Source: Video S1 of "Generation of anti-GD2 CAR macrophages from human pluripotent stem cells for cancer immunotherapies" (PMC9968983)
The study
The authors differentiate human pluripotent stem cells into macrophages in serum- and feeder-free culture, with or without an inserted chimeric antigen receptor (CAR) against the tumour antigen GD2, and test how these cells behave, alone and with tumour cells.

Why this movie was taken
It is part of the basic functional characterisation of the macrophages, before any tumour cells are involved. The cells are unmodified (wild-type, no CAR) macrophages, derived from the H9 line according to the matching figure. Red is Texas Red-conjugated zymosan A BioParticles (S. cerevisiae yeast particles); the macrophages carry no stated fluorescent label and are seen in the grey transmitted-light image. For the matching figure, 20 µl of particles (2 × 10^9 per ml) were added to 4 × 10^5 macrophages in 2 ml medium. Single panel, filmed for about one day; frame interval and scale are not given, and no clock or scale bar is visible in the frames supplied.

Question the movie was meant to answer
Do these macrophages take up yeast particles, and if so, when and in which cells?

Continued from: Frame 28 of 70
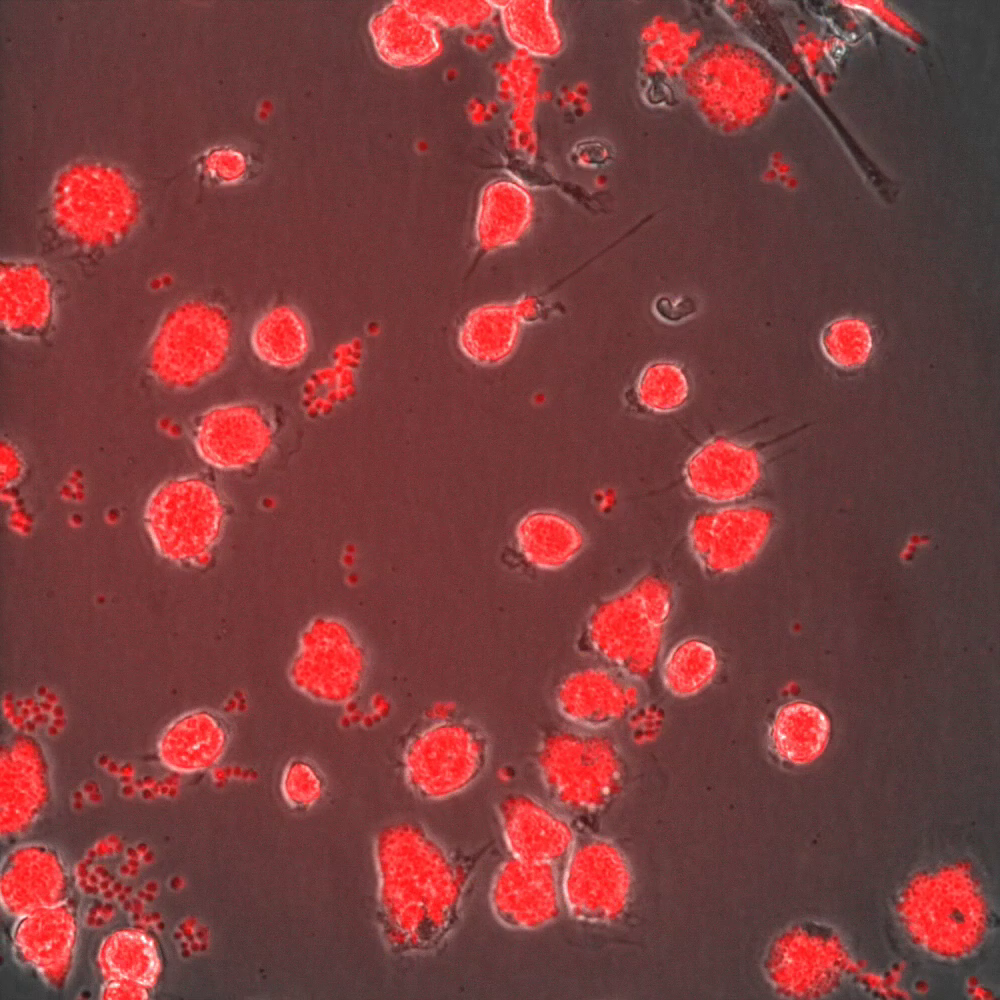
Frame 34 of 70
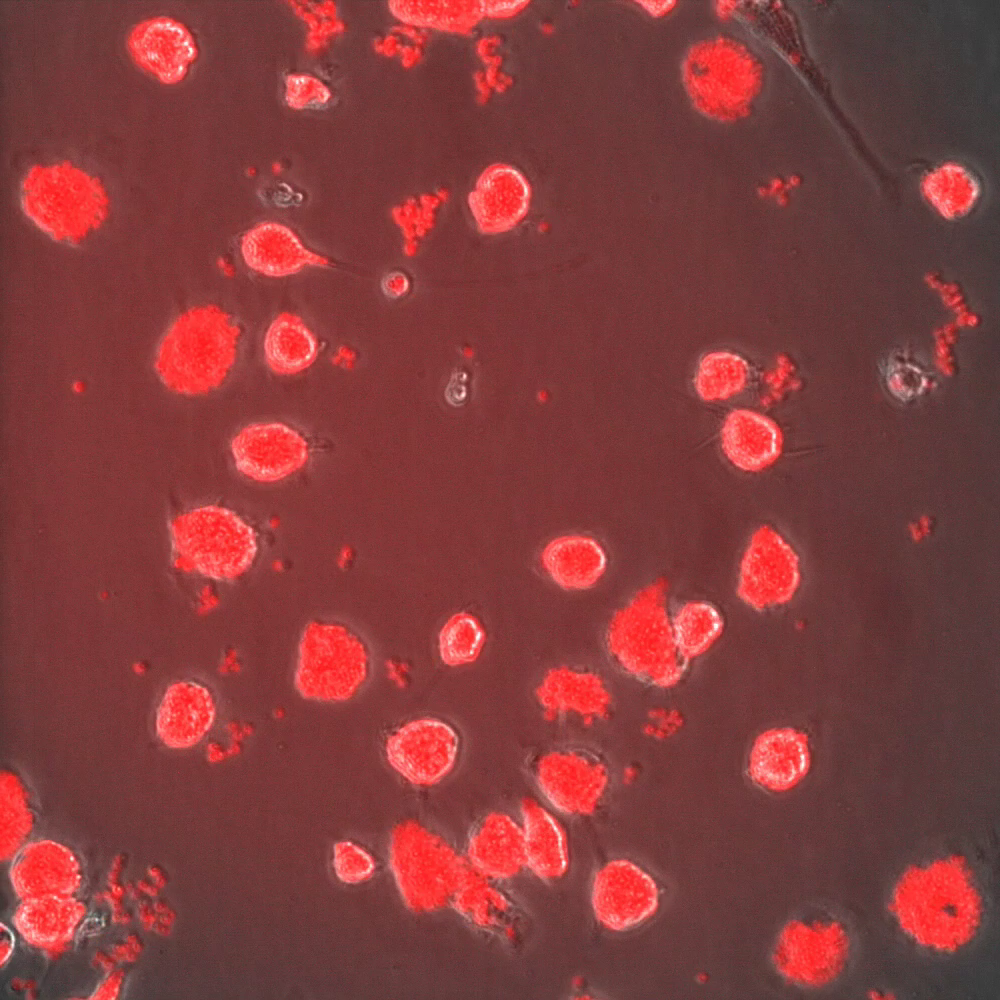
The macrophages add little visible zymosan and keep crawling and probing. A small loaded cell leaves the lower-left group, brushes past other cells and ends several cell widths away, so a full load does not immobilise it. The upper tailed macrophage pulls well away, and the small zymosan-bearing body it had been dragging rounds up on its trailing fibre; since it existed apart before the two met, it is probably a separate small cell caught there, not a shed piece of tail.

The small round cell on the central macrophage keeps moving to its edge, back over it and out again, so it probably lay on the surface throughout. Likewise, a granular, partly loaded region emerges from the full cell beneath the lower cluster, making overlap likelier than engulfment.

A flat, branched cell carrying little more than a single particle enters at the right, so poor uptake is not unique to the long top cell.

A particle patch beside the central macrophages persists, which suggests satiety or poor access. Particle texture softens in free patches too, so focus, not digestion, probably explains smoother cargo.

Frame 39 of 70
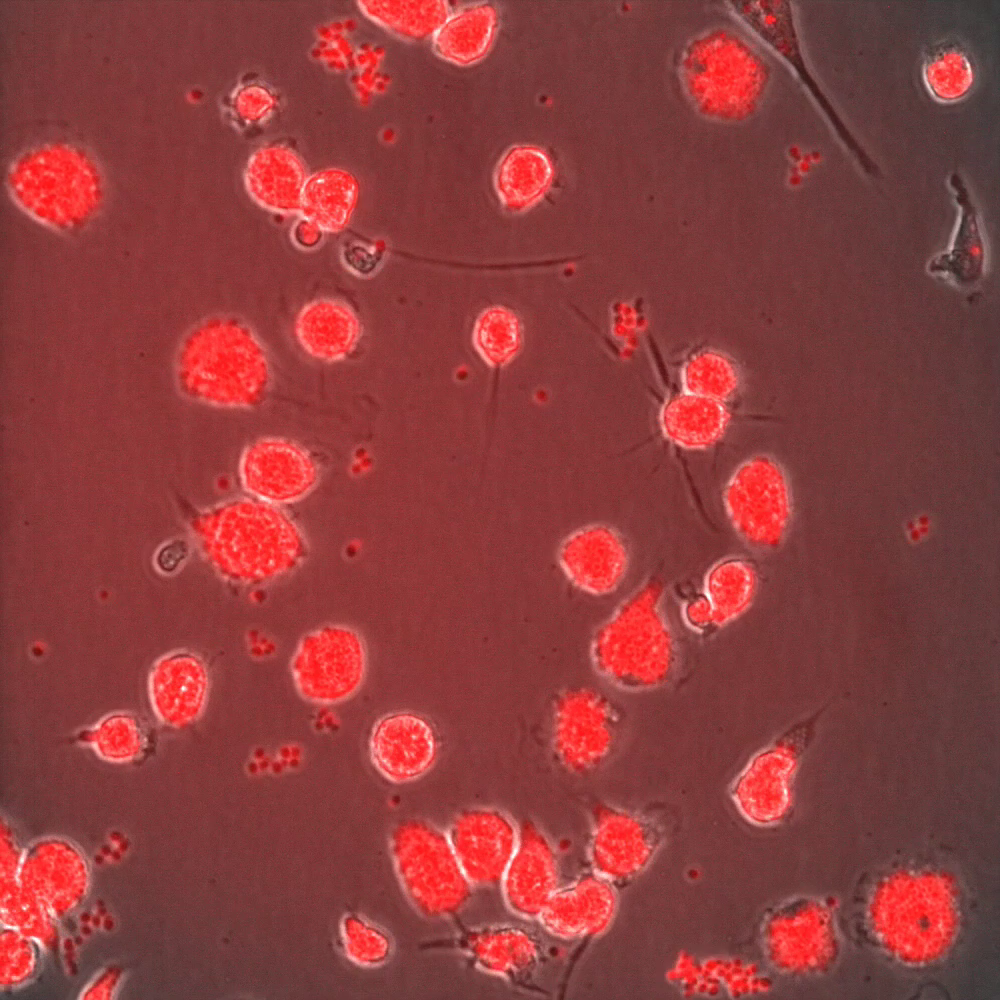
The macrophages now mostly migrate, with no clear new feeding. A small loaded cell crawls steadily from among the central cells to the open area above, trailing a fibre, so a full load still permits sustained, directed movement. The upper tailed macrophage retracts its thick tail and rounds up; the small zymosan-bearing body travels in with it, so it was probably tethered there, while the long fibre stays behind. A loaded cell from above reaches it as the tail disappears.

The lower-right cell extends a granular process nearly free of zymosan, so its bulky cargo stays in the cell body at this stage. The right-hand pair grows long, stiff-looking fibres, yet the nearby patch shifts away uneaten.

The sparse cell below the cluster now stands clear of its neighbour, ruling out their fusion or complete engulfment. The flat cell at the right keeps roaming, brushes a loaded macrophage and stays almost empty. Particles look discrete again inside cells and outside, supporting focus over digestion.

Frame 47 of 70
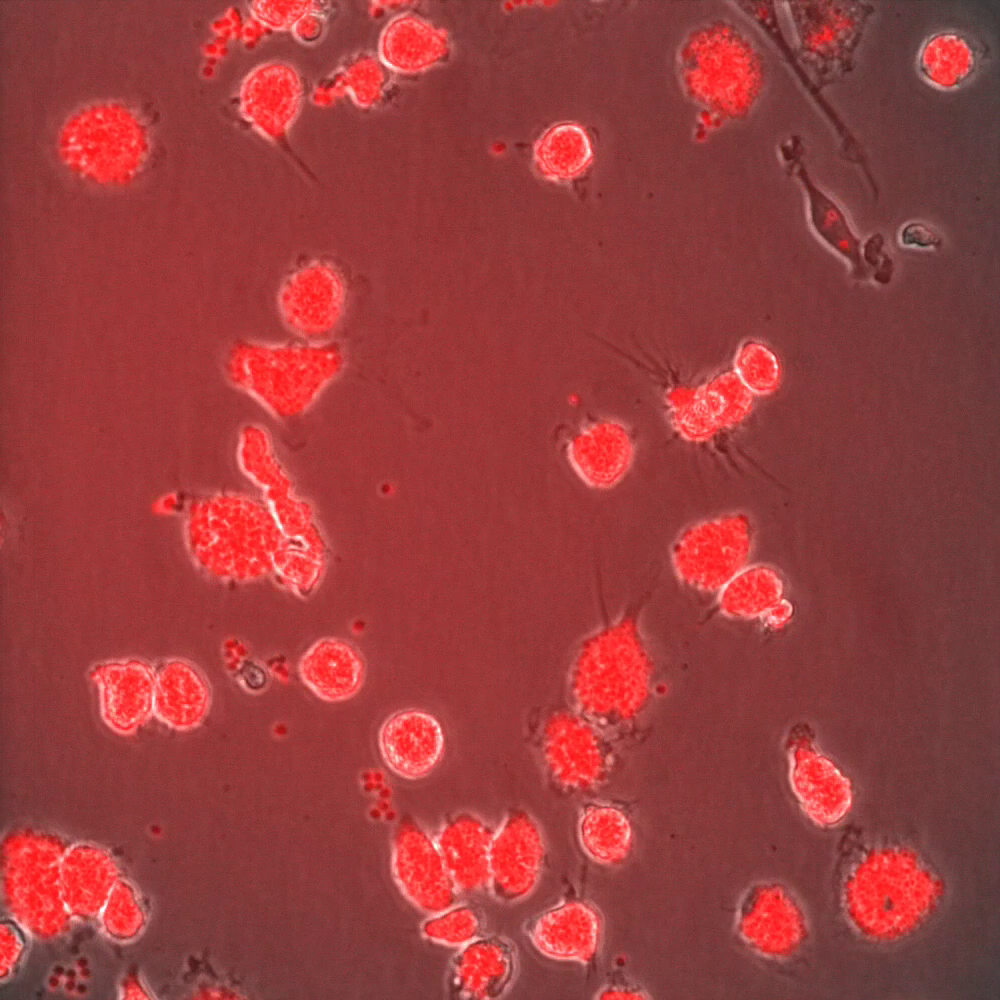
The loaded macrophages migrate widely while large neighbours stay put, so zymosan load does not set motility. The small loaded central cell meets the upper cell's long fibre part-way along, follows it to the far end, then crawls on to join the spiky right-hand pair; the fibre may have guided it, or the paths may merely have coincided. That fibre then shortens and disappears as its owner moves upward, consistent with a retraction fibre finally losing its anchor. The owner's former partner crawls many cell widths to a round cell at lower left.

The round cell above the large left macrophage stretches into a thin, twisted strand across it while keeping its own outline, so a packed cell can still deform strongly.

The lower-right macrophage stretches its granular process into a stalk, which some particles enter, then abruptly retracts most of it, probably by actomyosin contraction.

Beside the right-hand macrophages, a small zymosan-bearing body shifts around its neighbour, briefly extends fine processes, then rounds against it: probably a live small cell, not one being eaten. The flat right-hand cell roams yet stays almost empty.

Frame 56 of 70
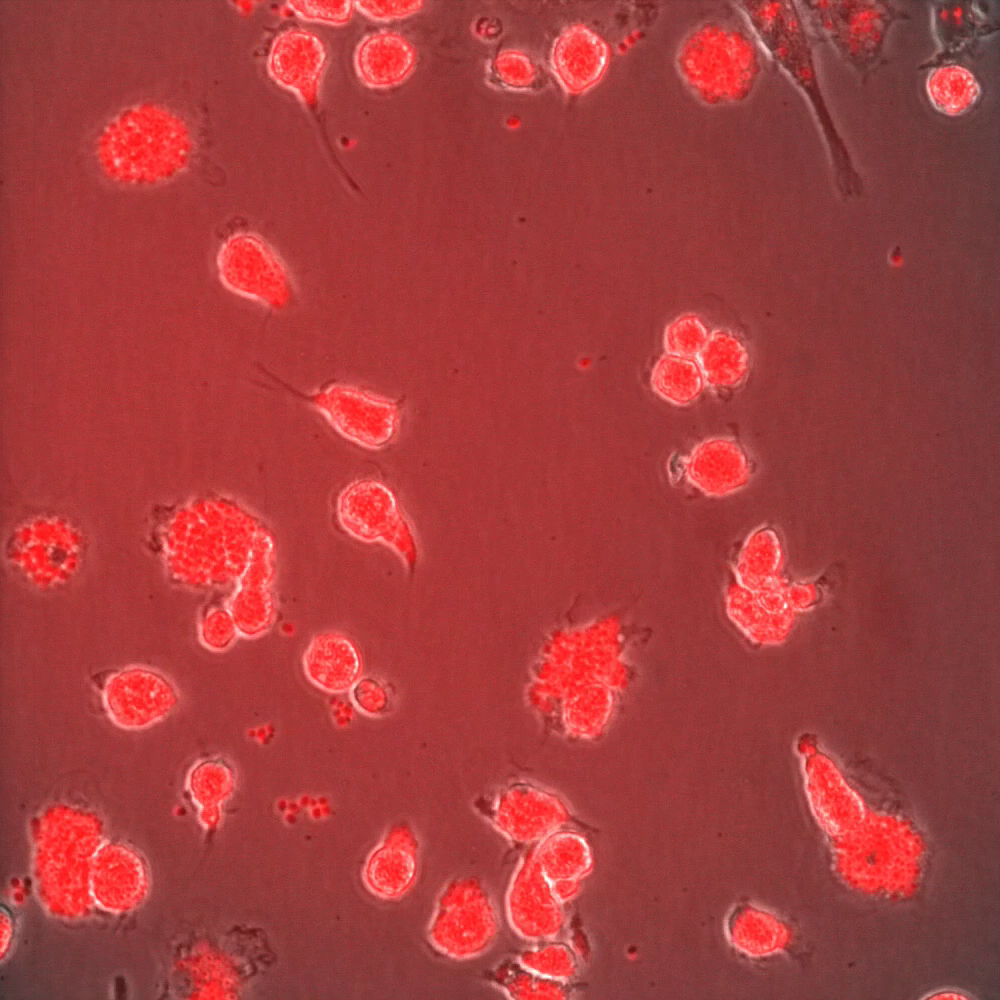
The macrophages keep their cargo and mainly polarise, regroup and climb over one another. The cell stretched across the large left macrophage nearly loses its border, then shows it again, favouring overlap over engulfment. The wedge-shaped cell above crawls inward and draws out a thin tail, consistent with actin-driven advance and a lagging rear.

On the right, the small roaming cell soon leaves the spiky cells for the group below, while they lose their long fibres and compact into a rounded trio. A tailed macrophage enters from the right edge and apparently covers two to four cell widths per frame to reach that lower group. The lower-right cell stretches its stalk again, then shortens it after pressing against its large neighbour, so extension and retraction recur.

The two large central macrophages nearly merge outlines, but the smaller one's border reappears, again favouring overlap over fusion. In the lower cluster, one macrophage now curves around a round loaded cell; this could be an early engulfing cup or just crowding. The nearby particle patch drifts past uneaten, suggesting satiety or poor access.

The long, flat top cell shows more of its body, with scattered particles: its uptake is low, but not absent.

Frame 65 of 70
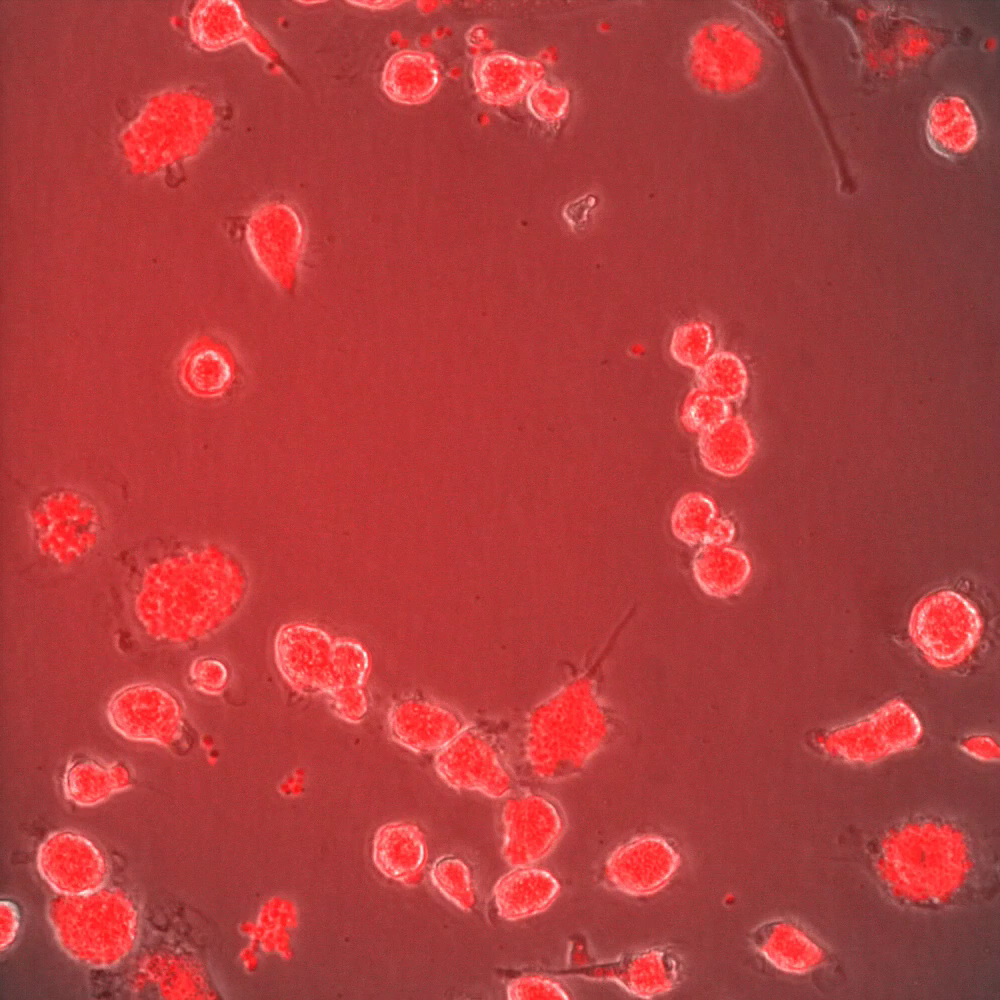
The macrophages disperse and regroup, and their close contacts prove reversible. In the lower cluster, the apparent engulfing cup opens within a few frames and its members separate into a loose string of intact, loaded cells, so crowding explains it. The cell stretched across the large left macrophage slides off whole, leaving a small zymosan-bearing body at its edge. The smaller central macrophage works its way around its large neighbour and leaves, ruling out fusion of that pair. The large one meanwhile extends a long process that remains through the interval.

The lower-right macrophage pivots on its large neighbour, detaches and keeps its tapered stalk. An elongated cell from the group below the rounded trio crawls down, presses against it and parts again. The inward-crawling tailed cell on the left draws back toward its tail, loses it, rounds up and stops; its front probably lost adhesion before its rear, but division or early death cannot be excluded. The long top cell's process thins with its tip still in place, consistent with an anchored tail under tension.

A large clump passes close to loaded cells and disappears without obvious filling, again suggesting drift. A small refractile body touches the right-hand column and moves off uneaten.

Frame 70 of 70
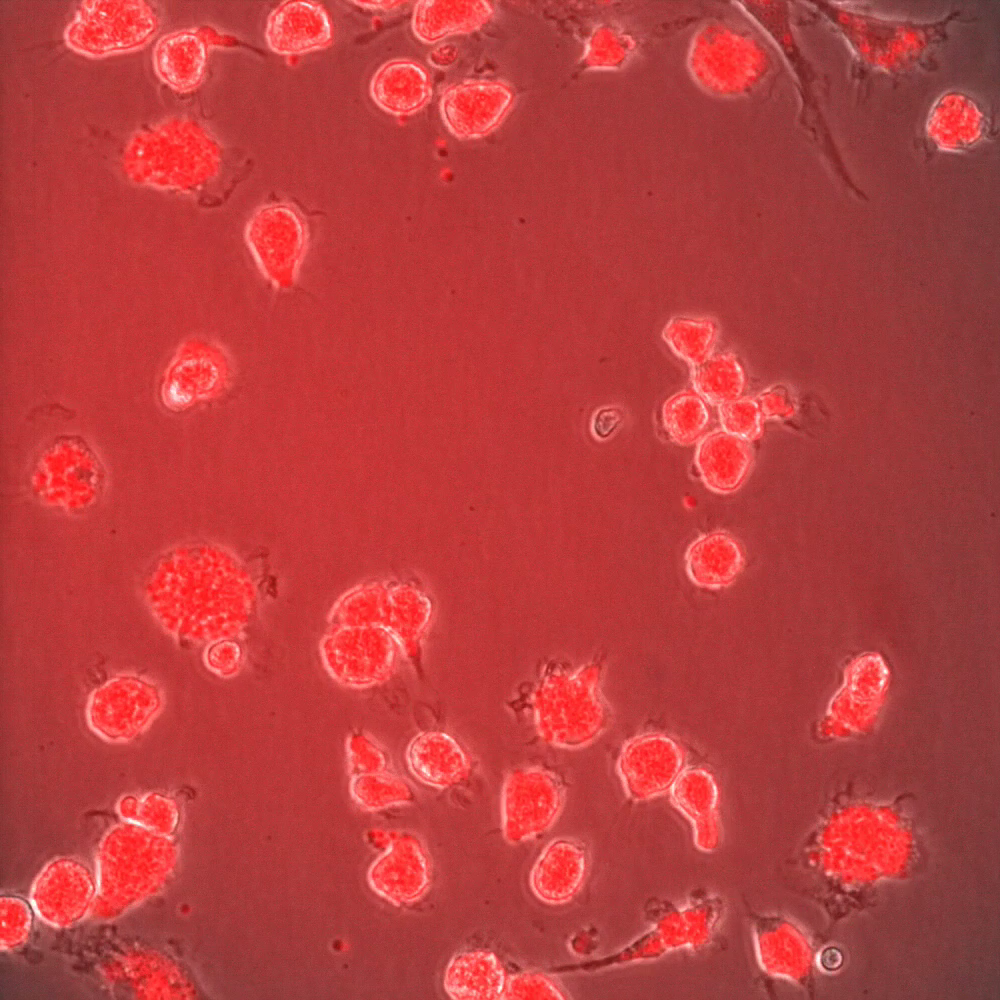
The macrophages finish the recording full and still moving. A tailed cell leaves the bottom group and presses against a round neighbour. In the right-hand column, the chain joins, breaks and repacks into a cluster, leaving one round cell apart, so these contacts remain temporary. The large central macrophage stretches its body along the long process, then pulls most of it back. The rounded cell on the left stays put and ends with a bright, refractile lobe; blebbing, death or a stalled division are all possible. The long top cell's process stays in place and gains fine side fibres, suggesting renewed spreading more than a tail about to snap.

One small particle patch reaches a loaded lower macrophage and ends against its hooked upper edge. This could be late capture, but binding is all that shows. Zymosan-poor refractile bodies still pass uneaten.

Overall, nearly all the recognisable macrophages took up zymosan, mostly by frame 5, with slower topping up and a few poor eaters, and loose particles are down to about 1% of their peak cover. Retained cargo during prolonged movement supports internalisation; digestion and efferocytosis remain unproven.

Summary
Macrophages made from pluripotent stem cells bind yeast-wall particles and probably enclose them in phagosomes. In human blood-derived macrophages, blocking Dectin-1 reduces zymosan uptake (PMC10341562). At frame 1 most zymosan lies free and cells hold few particles. Particles settle by frame 2, and most visible filling comes in the single step from frame 2 to 3; by frame 5 nearly every recognisable macrophage is packed. If 70 evenly spaced frames span 24 hours, that step is about 20 minutes and frame 5 about 1.4 hours. Laggards fill through about frames 7–16, although some pocket closure reflects cargo crowding as cells round up.

Loose zymosan falls steadily from its peak at frame 3 to about half by frame 9, a tenth by frame 28 and 1% by frame 70. Filled cell area levels off near frames 11–16. Two cells gain lasting filled area after meeting patches (frames 10–13), so grazing probably explains part of the later loss, with drift. From about frame 16, macrophages mainly crawl, probe and regroup. Full loads do not stop them, and contacts prove largely reversible: most apparent engulfment or fusion of neighbours resolves as overlap. Cells remain loaded and motile at the end.

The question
The movie answers this clearly for which cells and only partly for timing. Nearly all recognisable macrophages, round or elongated, acquire zymosan. Frames 2 and 3 bracket the main uptake, and frame 9 shows late fillers. A few flat, elongated cells carry little (frames 28 and 47). Dense signal within cell outlines, around dark pockets, and its retention during migration to frame 70 strongly support internalisation. However, Texas Red cannot separate every engulfed particle from a bound one, saturated signal prevents counting, and no uptake-blocked control is shown. The plateau could mean full cells or exhausted supply. Without a stated frame interval, exact times are unavailable. Digestion is not tested.

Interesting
1. Flat, elongated cells at the top and right take up only a few particles while still extending or roaming (top cell from about frame 16, right-hand cell from about frame 30). They could be a less phagocytic macrophage state, immature cells or another lineage. The low load is fairly certain, their identity unknown. Staining for CD14, CD68 and Dectin-1 after imaging would test this.

2. One loaded cell meets another's trailing fibre and follows it to its far end (frames 40–43). Fibres may guide migration by contact or deposited cues. Confidence is low from one case; tracking many cells against randomised paths, with membrane and actin labels, would help.

3. Diffuse Texas Red signal between cells rises steadily from about frame 4, while free particles keep the same contrast above it (checked to frame 44). That argues against simple display rescaling. Macrophages might release dye from processed cargo, but dye leaching, scattered light or baseline drift could explain it; in the paper's tumour co-culture movie the green background also drifts, downward. Confidence is low. Raw intensities, particle-only wells, supernatant measurements and a pH-sensitive zymosan dye, with cytochalasin D or lysosomal inhibitors, would separate these.

